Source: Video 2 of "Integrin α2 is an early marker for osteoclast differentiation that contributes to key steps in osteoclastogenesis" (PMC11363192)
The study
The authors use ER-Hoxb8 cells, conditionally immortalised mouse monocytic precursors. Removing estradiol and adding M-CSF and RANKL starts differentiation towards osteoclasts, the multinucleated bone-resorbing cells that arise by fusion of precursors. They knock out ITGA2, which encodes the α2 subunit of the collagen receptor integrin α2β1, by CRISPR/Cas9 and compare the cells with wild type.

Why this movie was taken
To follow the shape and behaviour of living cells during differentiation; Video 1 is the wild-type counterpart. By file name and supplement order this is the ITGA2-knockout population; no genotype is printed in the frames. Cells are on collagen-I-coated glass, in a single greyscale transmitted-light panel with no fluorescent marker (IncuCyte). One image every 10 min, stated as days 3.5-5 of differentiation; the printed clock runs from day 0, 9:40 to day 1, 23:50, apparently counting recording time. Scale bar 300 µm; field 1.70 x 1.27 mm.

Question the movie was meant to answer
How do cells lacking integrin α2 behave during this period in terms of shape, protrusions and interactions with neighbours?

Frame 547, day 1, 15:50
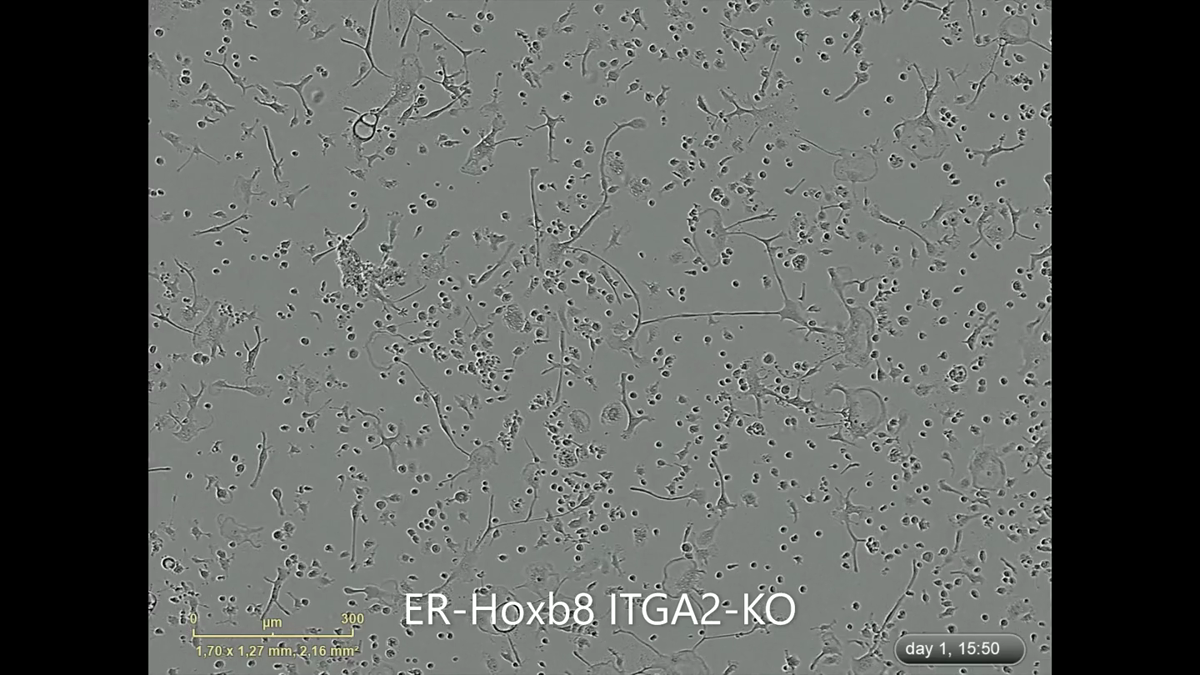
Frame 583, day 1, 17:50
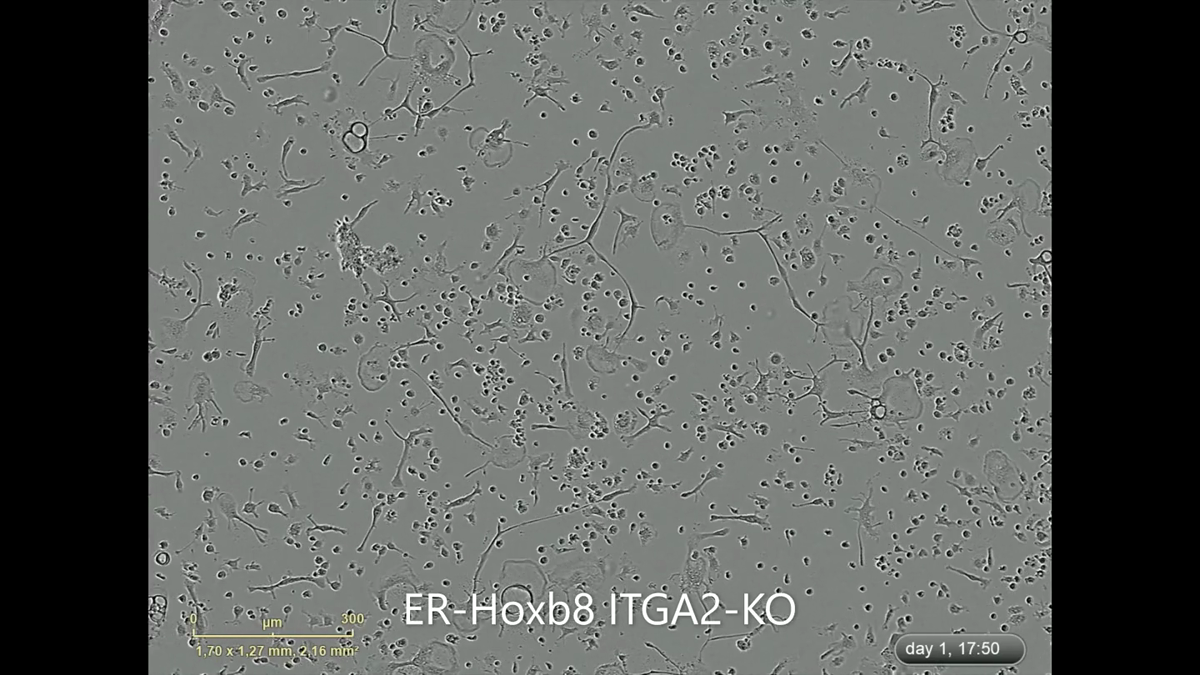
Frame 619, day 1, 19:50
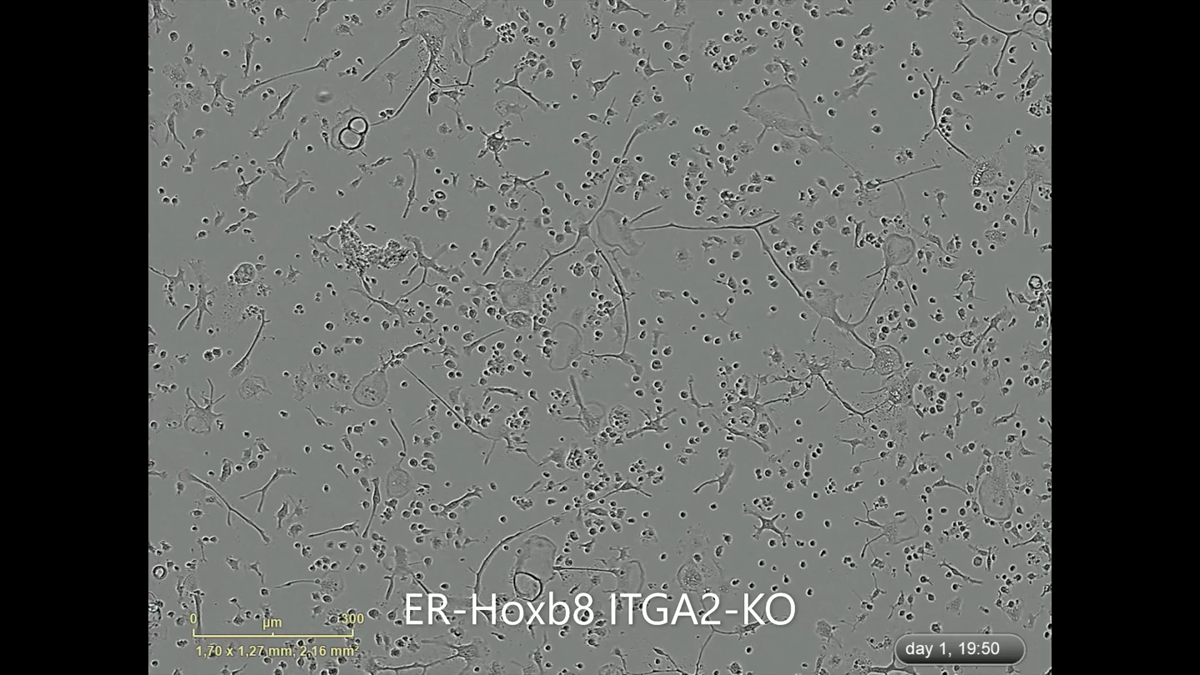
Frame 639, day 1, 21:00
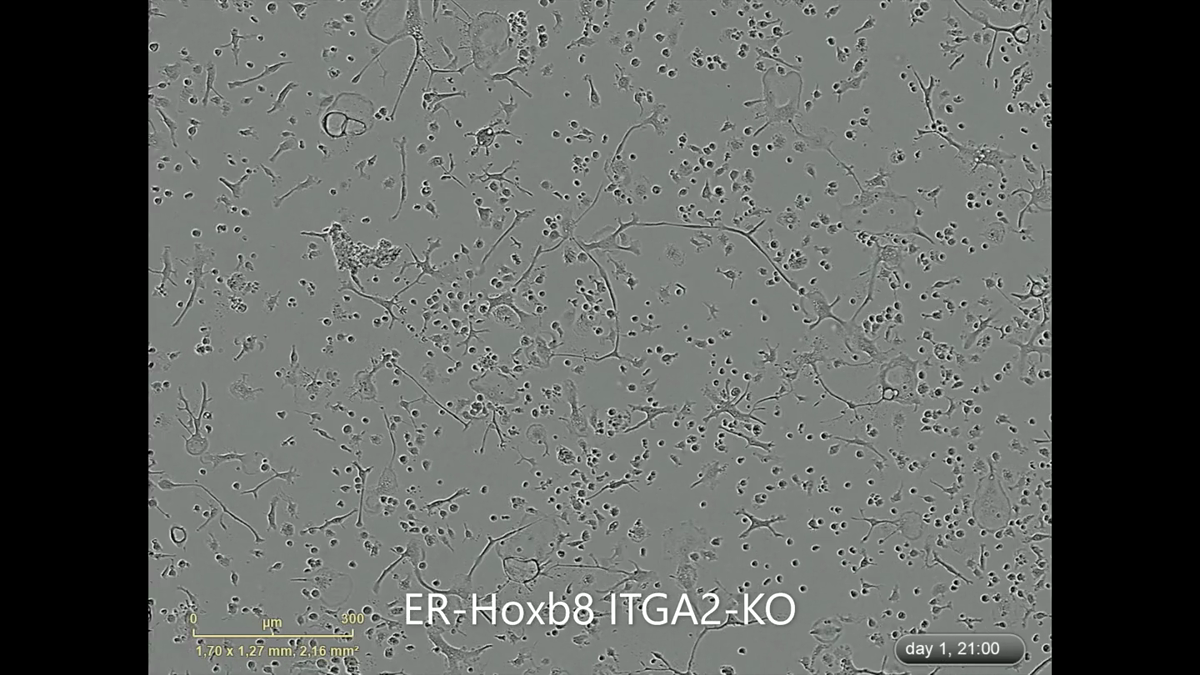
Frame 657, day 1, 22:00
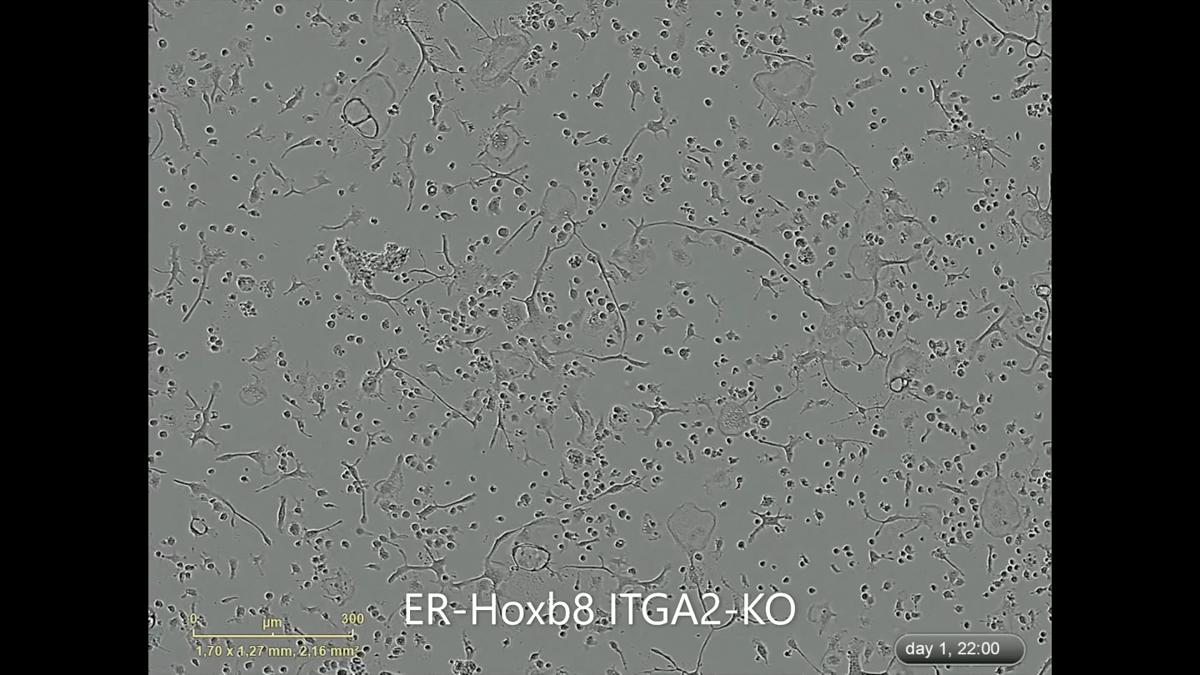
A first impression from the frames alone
Giant paired vesicles persist about 10 h and become surrounded by a spreading sheet. Seen: a vesicle-crowded cell centre gives rise by 13:40-14:00 to two vesicles, about 30 and 40 µm wide by 15:50. They stay a joined doublet to the end of the movie, turning and shifting together. Nearby sheets collapse and a neighbour leaves, then a thin sheet becomes visible around the doublet from about 19:20 and widens to about 90 µm. Inference: blebs of a dying cell would be expected to burst or drift off over this time, so giant vacuoles in a living cell are favoured. They could come from macropinocytosis or from failed endolysosomal fission or resorption. A cell spreading round a corpse remains possible. Neither the background nor the osteoclast programme explains vesicles of this size.

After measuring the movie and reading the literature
Giant bubbles grow inside osteoclast-like cells, both genotypes
In one film of normal cells and one of cells lacking integrin α2, a handful of spread cells turning into osteoclasts carry clear bubbles about 20-90 µm wide, so the bubbles do not depend on losing α2; what they are made of was not tested.

What cannot be settled comes first: these are single-plane transmitted-light movies. Whether the vesicles are closed, what fills them, which membrane bounds them and whether any holder is dying are untested.

The doublet itself is real. In the knockout movie a spread cell gathers bright vesicles from about frame 463, and by 507-513 two dark-rimmed vesicles stand out. The larger interior grows from 24 to about 42 µm; the smaller dips to about 21 µm before reaching about 30. They stay joined to the end, about ten hours.

The first reader placed the sheet late. Thin sheets border the vesicles from the start, shrink to fibres and specks at 551-595 as a linked cell body leaves, and spread again from around the doublet at 601-613. One cell that contracts and re-spreads is the simplest reading, but its identity across the contracted phase is inferred, so a neighbour covering a corpse keeps about 10%.

Other cases lower that rival. A spread sheet is seen with 4 of 5 sites in knockout and 3 of 4 followed in wild type. Wild type, the natural control, shows them earlier and larger, one reaching over 90 µm in a moving, ruffling cell. Dependence on α2 loss is therefore refuted by the reader's own test. One field per genotype allows no rate comparison.

Several measurements limit the story. Only 4 of 8 knockout and 4 or 5 of 11 wild-type tracks grow, and tracks are fragmented. A bright cluster precedes the ring in 3 of 4 onsets viewed; the largest wild-type vacuole starts as a single ring. One knockout vesicle is lost near 611-619 before a ring returns. One wild-type vacuole wrinkles and shrinks after 617, which would fit partial emptying, a single event.

The source passages do not describe giant vacuoles, yet Figure 3 shows a wild-type scanning EM cell with clustered rimmed compartments and DIC rings in both genotypes, and Figure 1 shows rings of about 30-80 µm. Identity with the movie's vesicles is inference. Figures 2 and 4-6 were not opened.

The nearest opened paper describes giant vacuoles from coalescing macropinosome-like vesicles in suspended epithelial cells; enlarged vacuoles are reported in Lrrk1-deficient osteoclasts. What remains is a live case in adherent osteoclast-lineage cells: ordinary, modest, and not a knockout phenotype.

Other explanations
1. Blebs of a dying cell, later covered by a neighbour (about 10%). For: the sheet shrinks to fibres and specks at 551-595. Against: vesicles arise beside an active sheet, grow, stay for 10 h, and 6 other sites have a spread sheet. Deciding test, a death marker, cannot be run; the supplement's TUNEL does not examine these cells.
2. Corpse or bubble lying on the cell (about 5%). Against: formation from a vesicle cluster; wild-type vacuole deforms with its cell. Needs z-data.
3. Adhesion ring, 'resorption lacuna'-like zone or surface pocket open to the medium, rather than a closed vacuole (about 10%). For: paper labels rings on glass as lacunae; rimmed compartments in scanning EM. Against: rings turn, move and share walls.
4. α2-specific defect (below 5%): wild type has at least 4 sites.
5. Optical or encoding artefact (below 1%): rim usually about 40-65 grey levels below background in dozens of frames, weaker (20-30) in several.
Probabilities approximate and overlapping.

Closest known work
NEAREST OPENED: PMC11542918 (passages), giant unilocular vacuole in MCF-10A cells from coalescing macropinocytosis-like vacuoles, favouring survival. Same: small vacuoles to a giant one in a living cell. Differs: suspended epithelial cells with disrupted actin. LEFT AS NEW: a live sequence in adherent, drug-free osteoclast-lineage cells of both genotypes.
PMC10135754 (passages): Lrrk1-deficient osteoclasts with enlarged cytoplasmic vacuoles; same cell type, different genotype, no such live sequence in passages read.
PMC11363192 (source, opened): structures visible, not described in passages read.
PMC3349023 and PMC4631598, word searches: live osteoclast fusion and fission; ER-Hoxb8 osteoclasts; no match for vacuole or vesicle terms (figures not viewed).
PMC7554939 (passages): review of osteoclast multinucleation; no giant vacuole in passages returned.
Not opened, search openings only: PMC11171791 (zebrafish macrophages with giant vacuoles, PIKfyve loss), PMC10803372, PMC5342458, PMC9944300.

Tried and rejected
Α2 link: rejected, wild type shows them. Late engulfing neighbour: not favoured. Genotype rate: not claimed; 0-5 detections per sampled frame in each movie, one field each, missed and false rings. Detector fails on rings under the caption and on divided clusters; those rest on eye. Universal growth: rejected, about half of tracks or fewer grow. General coalescence: rejected, one of four onsets shows no cluster. General persistence: rejected, one vesicle was lost. Literature searches found no spontaneous giant vacuoles in live osteoclasts, but cover open titles and abstracts only.

